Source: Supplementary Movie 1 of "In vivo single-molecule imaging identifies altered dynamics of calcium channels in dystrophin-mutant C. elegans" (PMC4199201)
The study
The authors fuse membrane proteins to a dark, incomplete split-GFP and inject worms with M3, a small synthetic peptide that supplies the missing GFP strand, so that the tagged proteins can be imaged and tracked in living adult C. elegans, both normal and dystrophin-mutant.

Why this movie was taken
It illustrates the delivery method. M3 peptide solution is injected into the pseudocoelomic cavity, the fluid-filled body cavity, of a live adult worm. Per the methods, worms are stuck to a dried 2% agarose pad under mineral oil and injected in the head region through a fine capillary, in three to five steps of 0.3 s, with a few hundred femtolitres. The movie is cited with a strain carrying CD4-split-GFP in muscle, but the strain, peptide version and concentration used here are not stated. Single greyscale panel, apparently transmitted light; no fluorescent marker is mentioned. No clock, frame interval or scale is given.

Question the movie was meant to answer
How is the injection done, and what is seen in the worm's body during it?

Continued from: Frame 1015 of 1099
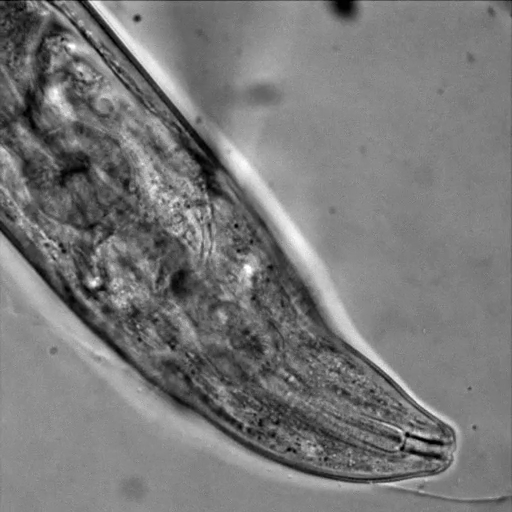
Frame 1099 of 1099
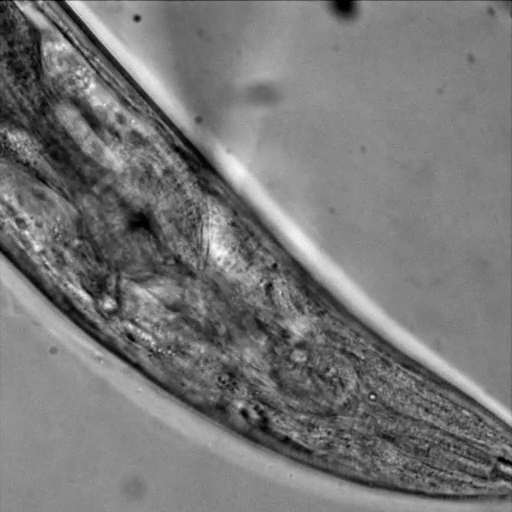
The worm takes fluid into its pseudocoelom in two further separate pulses, which strengthens the case for delivery. After a quiet start, smooth streaks sweep tailward from the capillary tip around the terminal bulb, while near body wall stays comparatively sharp and the space between bulb, gut and flank opens. After about twelve frames this stops, and granules regain texture and hold still. Some thirty frames later a second burst, about ten frames long, streaks the tissue on both sides of the bulb, then settles. The matching lengths and abrupt ends fit timed pressure steps like those in the methods, and the two-sided streaking suggests fluid spreads around the gut.

In each burst the bulb is kicked tailward and the nose moves forward or holds, so the straight grinder-to-mouth distance rises by about 3–4%. When the burst ends the bulb slides forward again, and the head keeps roughly 2% of extra length after the first of them. This supports the lengthening I suggested earlier, although straightening of the bent head contributes. Over the interval the whole head is carried forward past the nearly fixed capillary walls, leaving the tip beside the bulb, probably by hydraulic pressure, perhaps with muscle relaxation or movement farther back.

The flank straightens, and width at the bulb changes by only 1–2%, with no visible leak. Peptide binding, its full distribution and recovery remain unseen.

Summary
The adult worm's body wall, a stiff cuticle over hypodermis and muscle, encloses pressurised pseudocoelomic fluid around the pharynx and gut. Head muscles bend this tube, and fluid added to the cavity can spread around the organs. No clock is given, so times are frame numbers.

The worm swung its head freely at first (to about 214), paused (223–232), then slid back and forward (283–286). By about 395–424 the capillary tip lay on its flank. The wall dented over the isthmus from about 527, deeper by 565–577, and was pushed again around 655. Between 675 and 681 the dent vanished abruptly, the whole head jumped, and straight capillary walls appeared inside the body outline: probably the puncture. The worm then curled and pulled back (681–688). Three whole-head shoves followed (804–816, 836–846, 864–876), each larger than the last, without visible flow. Three bursts of tailward streaming (992–1002, 1032–1044, 1074–1084) then probably mark fluid entering. No leak or clear ballooning appeared.

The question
The movie answers this in large part. The capillary approaches the flank of the head near the isthmus and terminal bulb, dents the wall (527–675) and probably punctures it (675–681). Delivery shows best in the three late bursts: tissue streams tailward past the bulb, the cavity along the flank opens, bulb and gut are kicked tailward, the head lengthens by about 3–4%, and all partly settle when the burst stops. All six steps, shoves and bursts, last about 10–12 frames, as expected of a timed pressure pulse; if each is one of the 0.3 s steps in the methods, a frame lasts roughly 27 ms, but no clock confirms this. Why the first three gave no visible flow is not shown; a blocked or embedded tip is a guess. Injected volume, confinement of fluid to the pseudocoelom, M3 itself, GFP completion, spread through the body and survival after withdrawal are not shown.

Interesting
1. Fluid streams tailward and drives the bulb back while the nose moves forward, with body width at the bulb changing by only 1–2%. The cuticle may resist radial swelling, so added volume stretches the head along its axis. Confidence is moderate to high for the movement and low for the cause, since straightening and muscle could contribute. Test: inject fluorescent dye or beads into paralysed worms, with needle-only pushes as controls, and track tissue displacement.

2. The body wall dents down to about pharynx level and holds for more than 100 frames before giving way in a few. Cuticle stiffness and internal pressure may set the puncture threshold; in blunt-indentation tests internal pressure was the main determinant of the worm's stiffness (PMC10978802). Confidence is moderate; depth is uncertain in single focal planes, and a tap by the operator could have triggered the release. Test: measure indentation force in collagen mutants and in worms at altered osmolarity, and compare dystrophin mutants.

3. Three equal-length shoves of rising size precede the bursts of the same length. The operator may have raised the pressure or freed a blocked tip before fluid reached open pseudocoelom. Confidence is moderate for the matching lengths and low for the cause. Test: record the injector's pressure trace with the movie and add a dye to the solution.

